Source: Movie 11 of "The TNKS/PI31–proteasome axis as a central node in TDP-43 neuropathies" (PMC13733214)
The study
The authors use cultured cells, neurons and a mouse line carrying the ALS-linked human TDP-43-A315T mutation to study how TDP-43 and the enzyme tankyrase (TNKS) relate to proteasome activity and to proteasome movement along axons.

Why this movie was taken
It is one of four examples of non-transgenic wild-type neurons given the TNKS inhibitor XAV939, to be compared with DMSO-treated wild-type neurons and with transgenic neurons with or without the drug. Primary motor neuron cultures from E12.5 mouse spinal cord (around 60% of cells are motor neurons) received 2 µM XAV939 for 15 h, then 1 µM MV151 for 1 h, and were imaged live at 6 days in vitro by spinning-disc confocal. Red is MV151, a fluorescent probe that binds active 20S proteasomes. The thin coloured lines appear to be particle tracks added in Imaris; their colour code is not stated. Single panel. Stated tracking interval 0.5 s per frame; printed clock 0:00 to 3:00, apparently min:s. Scale bar 15 µm.

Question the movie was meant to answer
Do labelled proteasomes move along axons in wild-type neurons treated with the TNKS inhibitor, and if so how far, how fast and in which direction?

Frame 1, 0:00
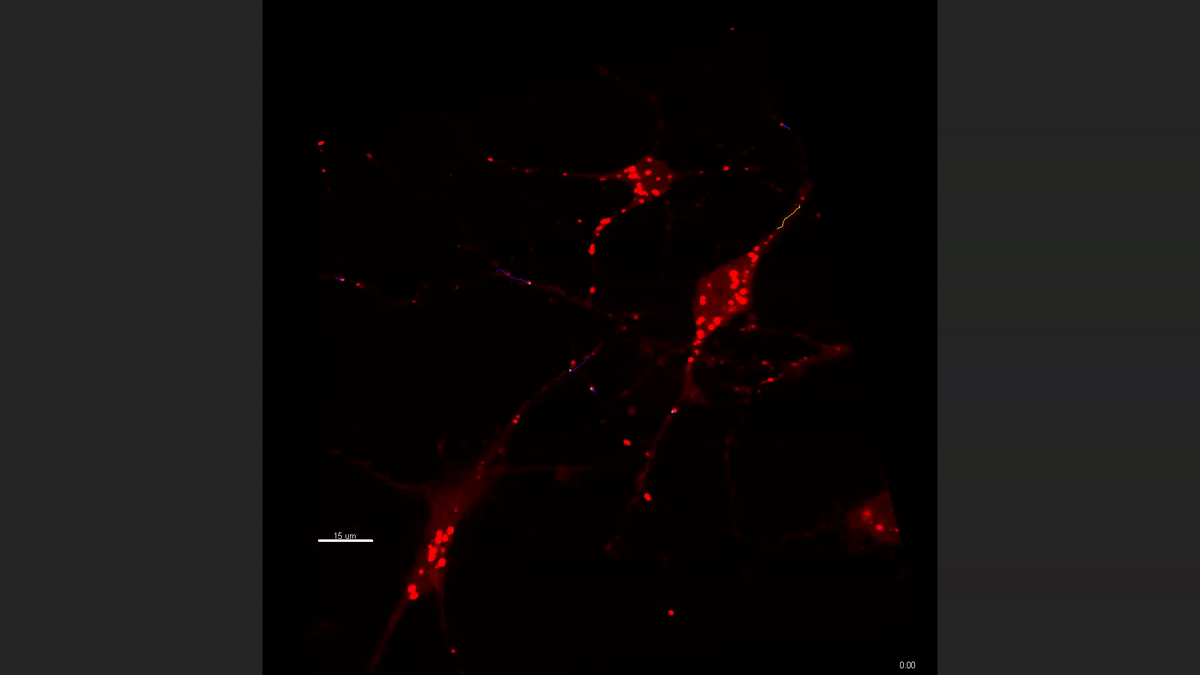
These spinal cultures contain mostly motor neurons, whose long neurites need protein-degrading machinery far from the cell body. Proteasomes clear damaged and regulatory proteins. Other work describes PI31 as an adaptor for dynein-driven proteasome transport in axons and as an assembly factor for 26S proteasomes (PMC12148024); riding on membrane organelles, with kinesin for outward trips, is another possible route. TNKS is reported to modify PI31, so inhibiting it with XAV939 could alter proteasome assembly or transport. This cell group tests whether movement continues in wild-type neurons under the drug, but any drug effect needs the DMSO comparison.

After 15 h of XAV939, the neurons still held proteasomes active enough to bind MV151. Activity probes of this kind bind the catalytic sites irreversibly and block them (PMC6710370), so the signal shows where once-active proteasomes are, not that they are still degrading. Diffuse signal fills the cell bodies, consistent with a soluble pool, while large bright puncta crowd part of the soma and the bases of neurites. Smaller puncta are strung along thin processes. A single 20S particle is far below resolution, so each punctum is probably a cluster or proteasomes on an organelle; probe trapped in lysosomes could also contribute.

Nothing has yet been shown to move. The short tracks already drawn on a few neurites probably display whole paths in advance, and most puncta carry none. No marker separates axons from dendrites.

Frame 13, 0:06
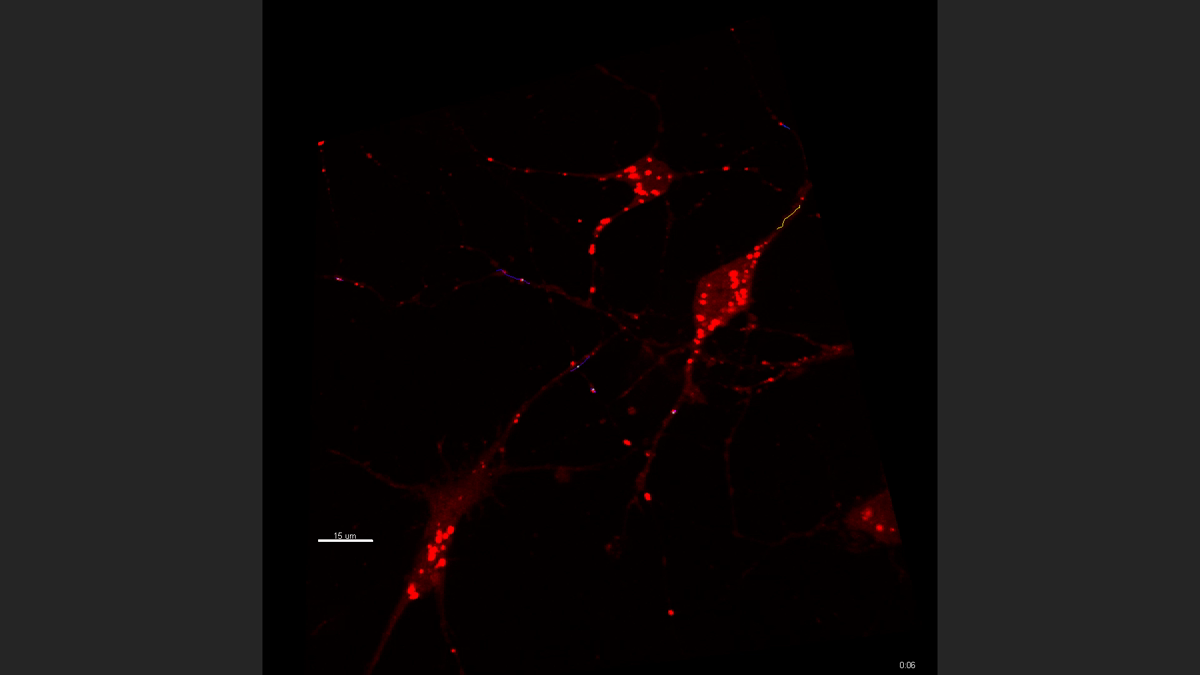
A few labelled puncta are now moving along neurites in these drug-treated neurons, while most of the proteasome signal stays put. In six seconds, one tracked punctum advances about 2 µm along the process rising from the lower-left neuron, heading away from that cell body if the process belongs to it. Another moves about 2 µm along a neurite whose parent cell is unclear, so its direction cannot be called outward or inward.

That averages roughly 0.3 µm/s, plausible for motor-driven transport with pauses, although so short a run does not rule out random movement. Close neighbours hardly shift, which argues against movement of the whole neurite. Other tracked puncta barely move, and the large clusters in the cell bodies hold position, perhaps because they are anchored, stored or too bulky to travel.

Fine processes look clearer everywhere at once, probably from video compression rather than proteasomes arriving.

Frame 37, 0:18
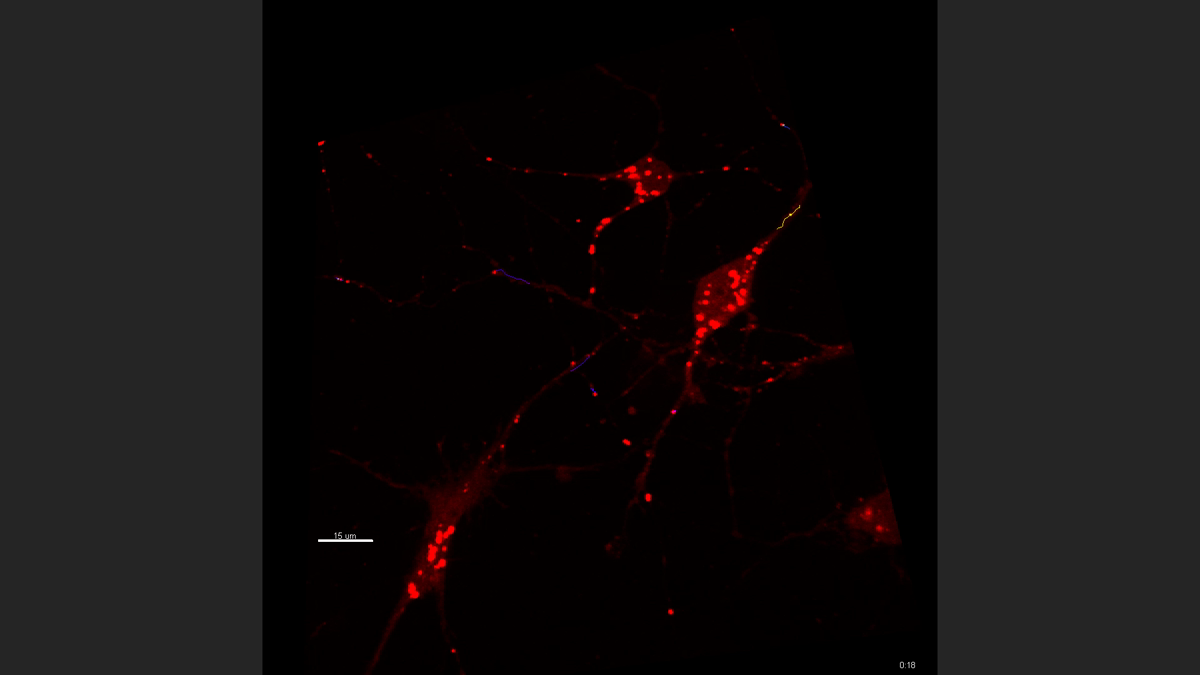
Individual puncta of labelled proteasomes now make sustained runs along neurites, in more than one direction. On the process rising from the lower-left neuron, the tracked punctum travels about 4 µm further outward in six seconds, then stops where it reaches a parked spot. The punctum on the upper-left neurite keeps one heading for about 8 µm over the twelve seconds, averaging near 0.7 µm/s. At about 0:12 it meets a fainter punctum, and the two then move on as one spot, either attached or too close together to separate. Such persistence makes random drift unlikely and suits microtubule motors that run, then stall or detach.

A third punctum, parked on the process above the large central neuron, sets off at about 0:10 and moves about 5 µm toward that cell body. If this process is an axon, with microtubule plus ends pointing outward, dynein would be the likely motor, and kinesin for outward runs. In a dendrite, mixed polarity would blur that assignment.

Most somatic clusters stay put, so the mobile fraction remains small. Transport clearly persists under XAV939, but whether the drug changes it cannot be judged here.

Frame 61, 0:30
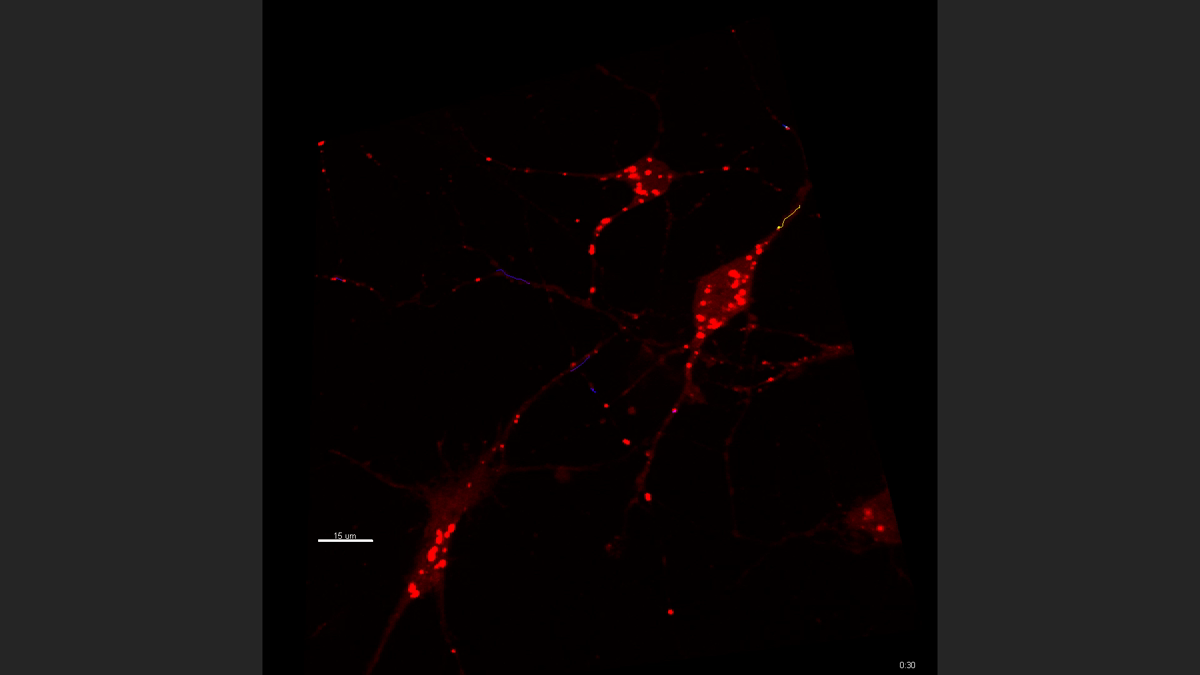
Labelled proteasomes keep moving in bursts separated by pauses, so a stall need not end a journey. The punctum on the upper-left neurite waits about two seconds, then resumes the same heading for about 5 µm, averaging near 0.5 µm/s. Further along this neurite, a fainter punctum runs the same way for about 6 µm at a similar pace, so the runner is not alone in its direction. Below the lower-left neuron's long process, another punctum covers about 4.5 µm in six seconds, then stops well short of a stationary cluster. It and the first runner go beyond the ends of their drawn tracks, so those tracks understate travel.

Above the large central neuron, the tracked punctum slows, then ends about 5 µm closer to that cell body, extending its inward movement. The outward-moving punctum from the lower-left neuron remains nearly stalled, edging on about 1 µm.

Stop-and-go movement along a fixed path suits motors that detach, become blocked or compete with opposing motors; which applies is a guess. Most puncta in the cell bodies and neurites hold position, so proteasomes remain mainly stationary while a few are redistributed.

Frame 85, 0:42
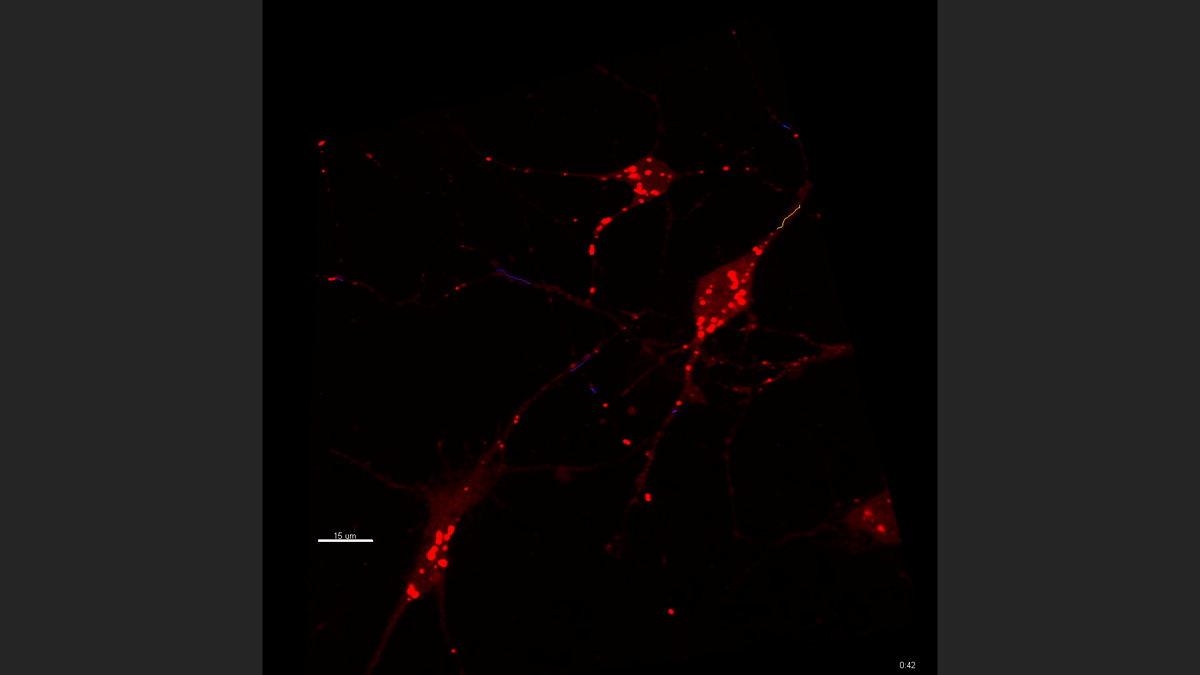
Two carriers that had travelled together now part, so motors are engaged on each punctum separately. At about 0:37 the moving spot on the upper-left neurite splits: a trailing punctum halts where they separate, while the leading one keeps its heading, covering about 6 µm in all at 0.5 µm/s and closing on a fainter punctum that creeps the same way ahead of it. Which of the two is the original runner is inferred from brightness and heading.

On the process below the large central neuron, a punctum moves about 3 µm toward that cell body in the first eight seconds, then slips back by up to 1 µm. Motors may be pulling against one another or losing grip, but a reversal this small could also be a loosely tethered particle. Farther out beyond the same neuron's upper process, another punctum covers about 3 µm, inward if that branch belongs to this cell.

The inward-moving punctum nearer the soma has stopped about 5 µm from the clusters at the neurite base, dimmer but still distinct, so it has not yet been delivered. The outward runner from the lower-left neuron remains stalled.

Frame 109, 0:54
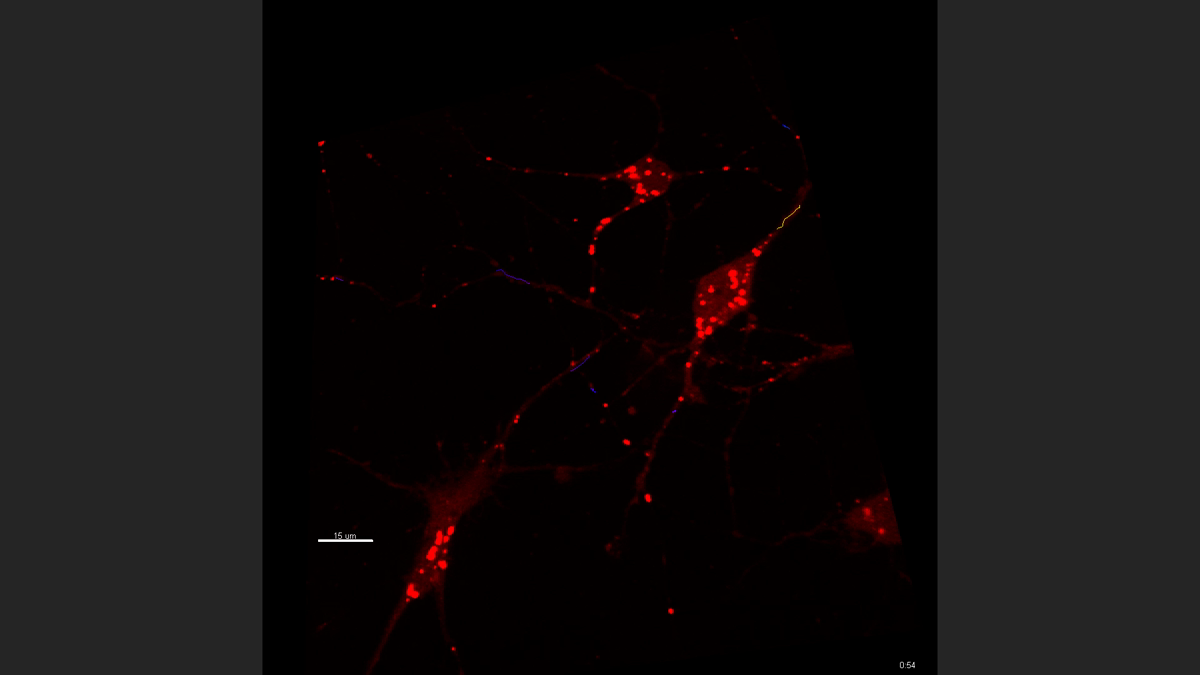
Motor-driven transport speeds up for one labelled punctum, showing that its pace is not fixed. The runner on the upper-left neurite covers only about 2 µm in the first six seconds, then 5-6 µm in the next six, close to 1 µm/s. In that fast phase, at about 0:50, it overtakes the fainter punctum ahead, which then slips back about 2 µm and stays behind. So a neighbour on the same thin neurite need not block a carrier, perhaps because they use different microtubules. The slow phase may instead reflect fewer engaged motors or an unseen obstacle. Since the start, this runner has travelled almost 30 µm in one direction, which strongly favours processive transport over drift.

Inside the tapered part of the lower-left soma, near the base of the long process, a small punctum moves about 6 µm toward the somatic clusters, then becomes too faint to follow. That cell thus shows both outward and inward movement. Its earlier outward runner remains stalled, as does the punctum far along the central neuron's upper process. That cell's lower-left neighbour keeps its clusters in place.

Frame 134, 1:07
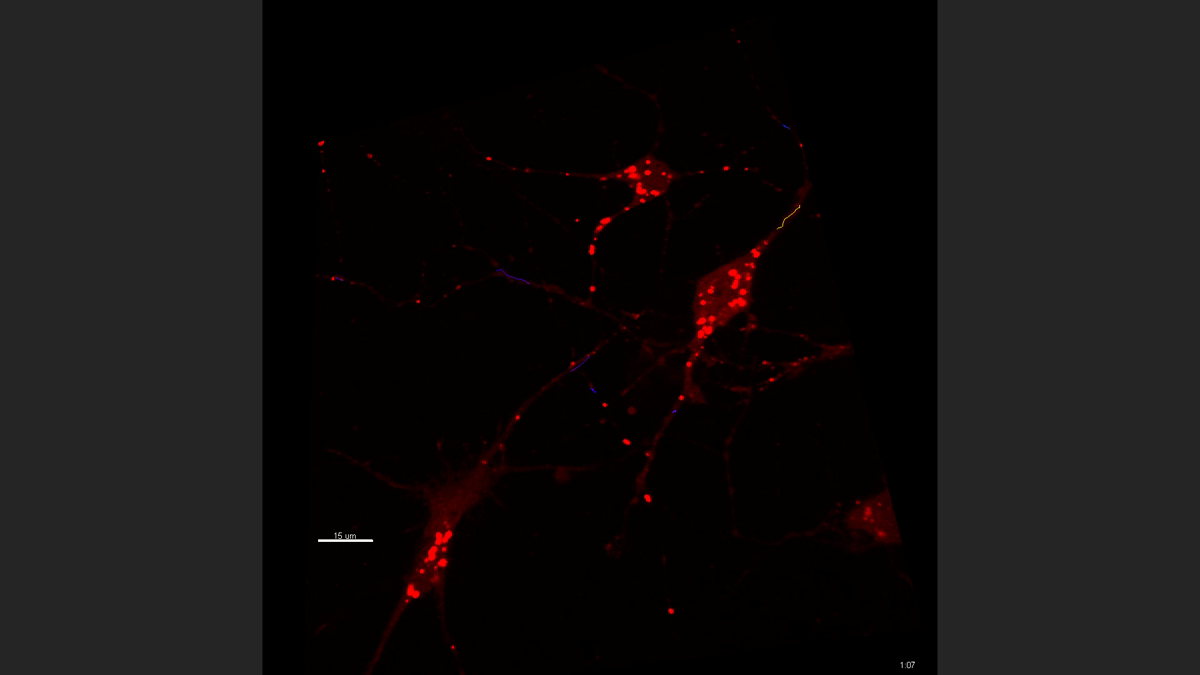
Stalled journeys restart in these drug-treated neurons. On the central neuron's upper process, the far punctum stays almost still for about six seconds, then moves 2 µm toward the soma. Nearer the soma, the first inward punctum, parked since about 0:32, sets off at about 1:04 and covers about 3 µm in the same direction. Both keep their inward heading, so they were probably paused with motors still available, rather than permanently anchored.

The long-distance runner on the upper-left neurite slows again, adding about 4 µm at an average near 0.35 µm/s. The punctum it left behind moves about 2 µm the same way, and another near the far end of that neurite moves on to the field edge and is lost from view. Shared direction suggests a common motor bias on this process.

The lower-left neuron carries traffic both ways. At the base of its long process, a punctum moves about 5 µm toward the soma, until it reaches a parked spot. Farther out, its stalled outward runner dims abruptly at about 1:01 as a fainter punctum appears ahead and moves roughly 4 µm further outward, so a group of carriers probably came apart. Its somatic clusters shift by no more than about 1 µm.

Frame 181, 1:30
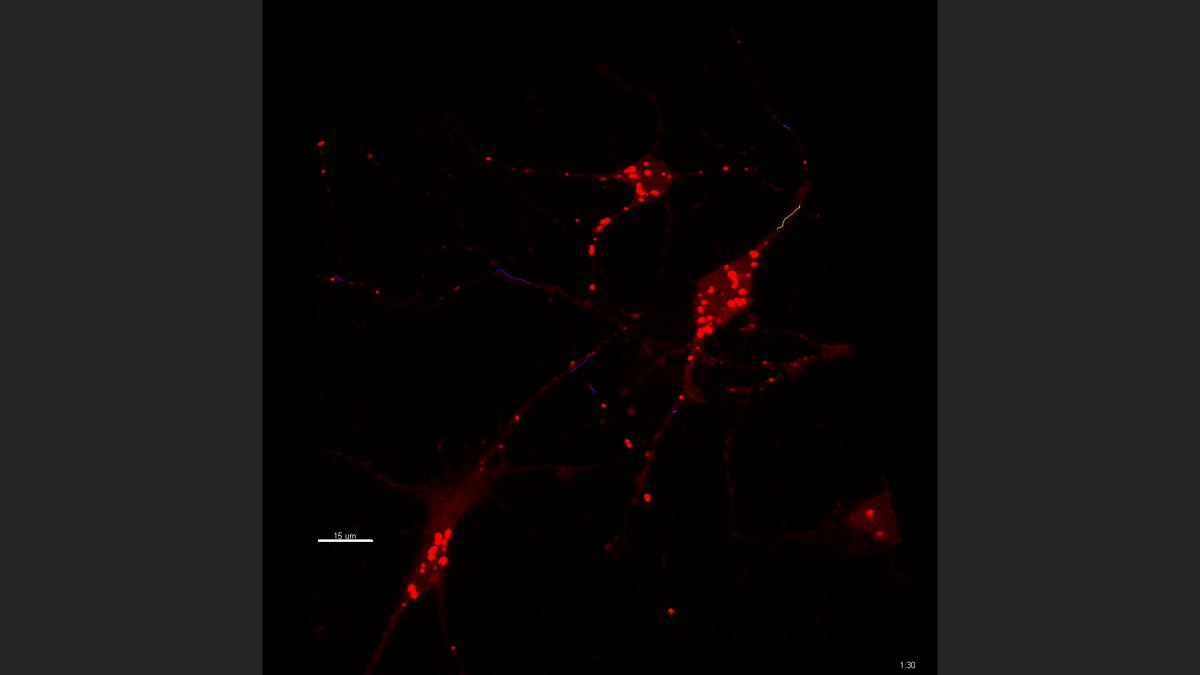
Processive transport carries the runner on the upper-left neurite about 12 µm further in 23 s without a visible reversal. It starts slowly, moves at roughly 0.7-0.8 µm/s for several seconds, then averages near 0.25 µm/s. Since the start it has travelled about 45 µm in 90 s, so in wild-type neurons under XAV939 some labelled proteasome carriers can still cover distances useful for supplying or clearing a neurite. Its follower now barely moves, while behind both a very faint punctum runs the same way for over 10 µm, which suggests that motor engagement is set carrier by carrier even on a shared track.

The central neuron takes in a carrier: its first inward punctum slips past a parked spot and by about 1:11 reaches the clusters at the base of the upper process, where it is lost among them. Inside the soma, a large cluster moves about 4 µm toward that base in five seconds, so clusters there can also be transported. The second inward punctum goes another 5 µm toward the soma, consistent with dynein if this is an axon.

The lower-left neuron's former runner stays stalled. Below the central neuron, a large stationary cluster ends up looking two-lobed, probably neighbouring carriers separating slightly without travelling.

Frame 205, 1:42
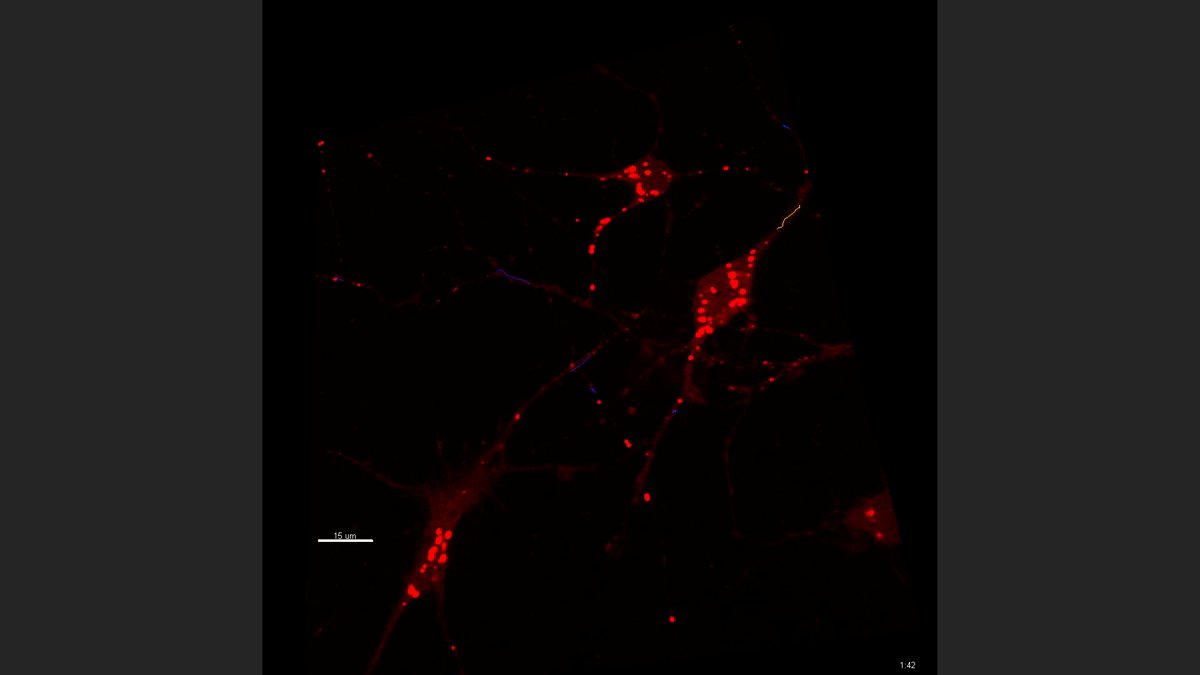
The neurons continue to recruit different carriers into motion, including puncta that had looked parked. A bright isolated punctum below the central neuron stays still until about 1:36, then creeps about 2.5 µm away from it at near 0.4 µm/s along a process too faint to assign. The one that earlier ran beyond its drawn track, below the lower-left neuron's long process, sits for about eight seconds and then jumps 2 µm back in less than two. That backward jump is faster than most runs here, so recoil on a tether is as likely as a motor stepping.

The upper-left runner adds 5-6 µm, reaching roughly 50 µm in total. On the central neuron's upper process, the inward punctum advances 2-3 µm, while below its soma another creeps about 1 µm outward. In the lower-left neuron, a faint punctum enters the soma from the long process's base, covering about 9 µm at near 0.75 µm/s, possibly dynein-driven return. That cell's stalled runner and the large somatic clusters barely move.

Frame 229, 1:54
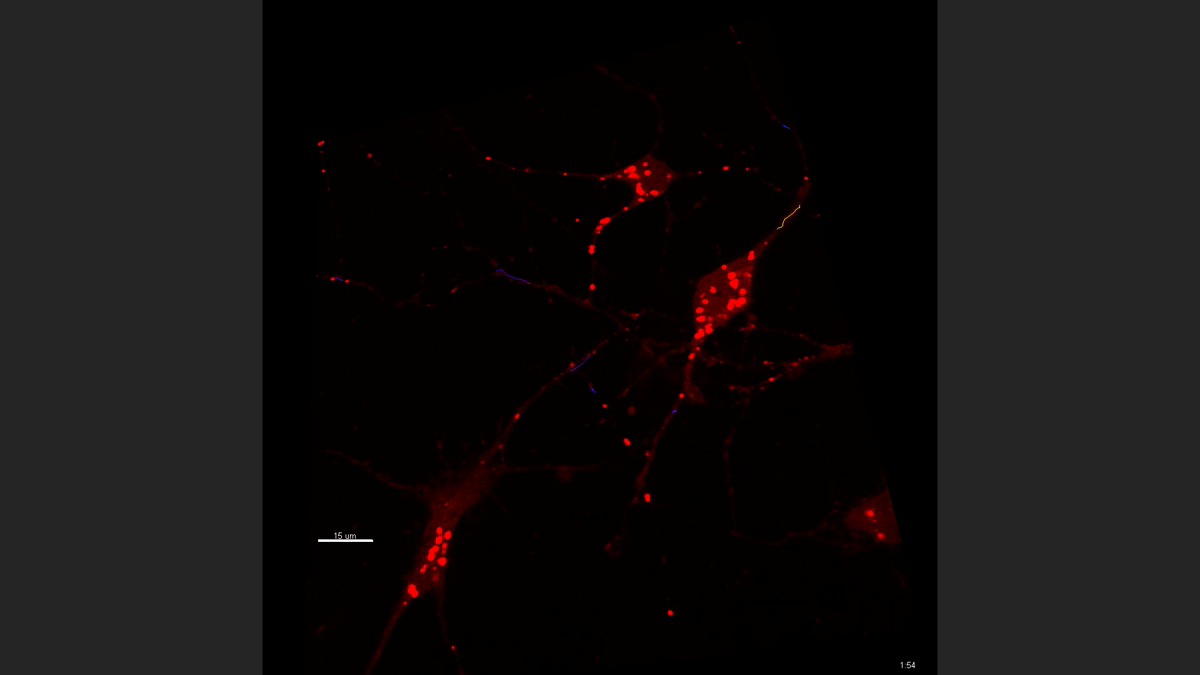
Some labelled proteasome carriers snap back, as expected if a motor lets go of cargo held on an elastic tether, although opposing motors could also reverse them. The bright isolated punctum below the central neuron gives back about 1.7 of its 2.5 µm within three seconds, at up to 1.5 µm/s, well above its outward pace, then stops. The one beyond the drawn track does the converse: it waits until about 1:49, then moves slowly back out by about 2 µm to where it sat before its jump. The punctum on the central neuron's lower process, which had crept outward, moves about 1.5 µm back toward the soma.

Others keep their heading. The upper-left runner slows to roughly 0.25 µm/s, adding about 3 µm as it closes on a punctum ahead. Its follower shifts about 2 µm the same way and slips back, just as the very faint punctum from behind catches up with it. The central neuron's upper punctum moves another 2 µm inward.

In the lower-left soma, the faint punctum that had entered pauses, then moves about 5 µm toward the clusters after 1:48, so delivery to that pool is plausible, but it has not yet reached them.

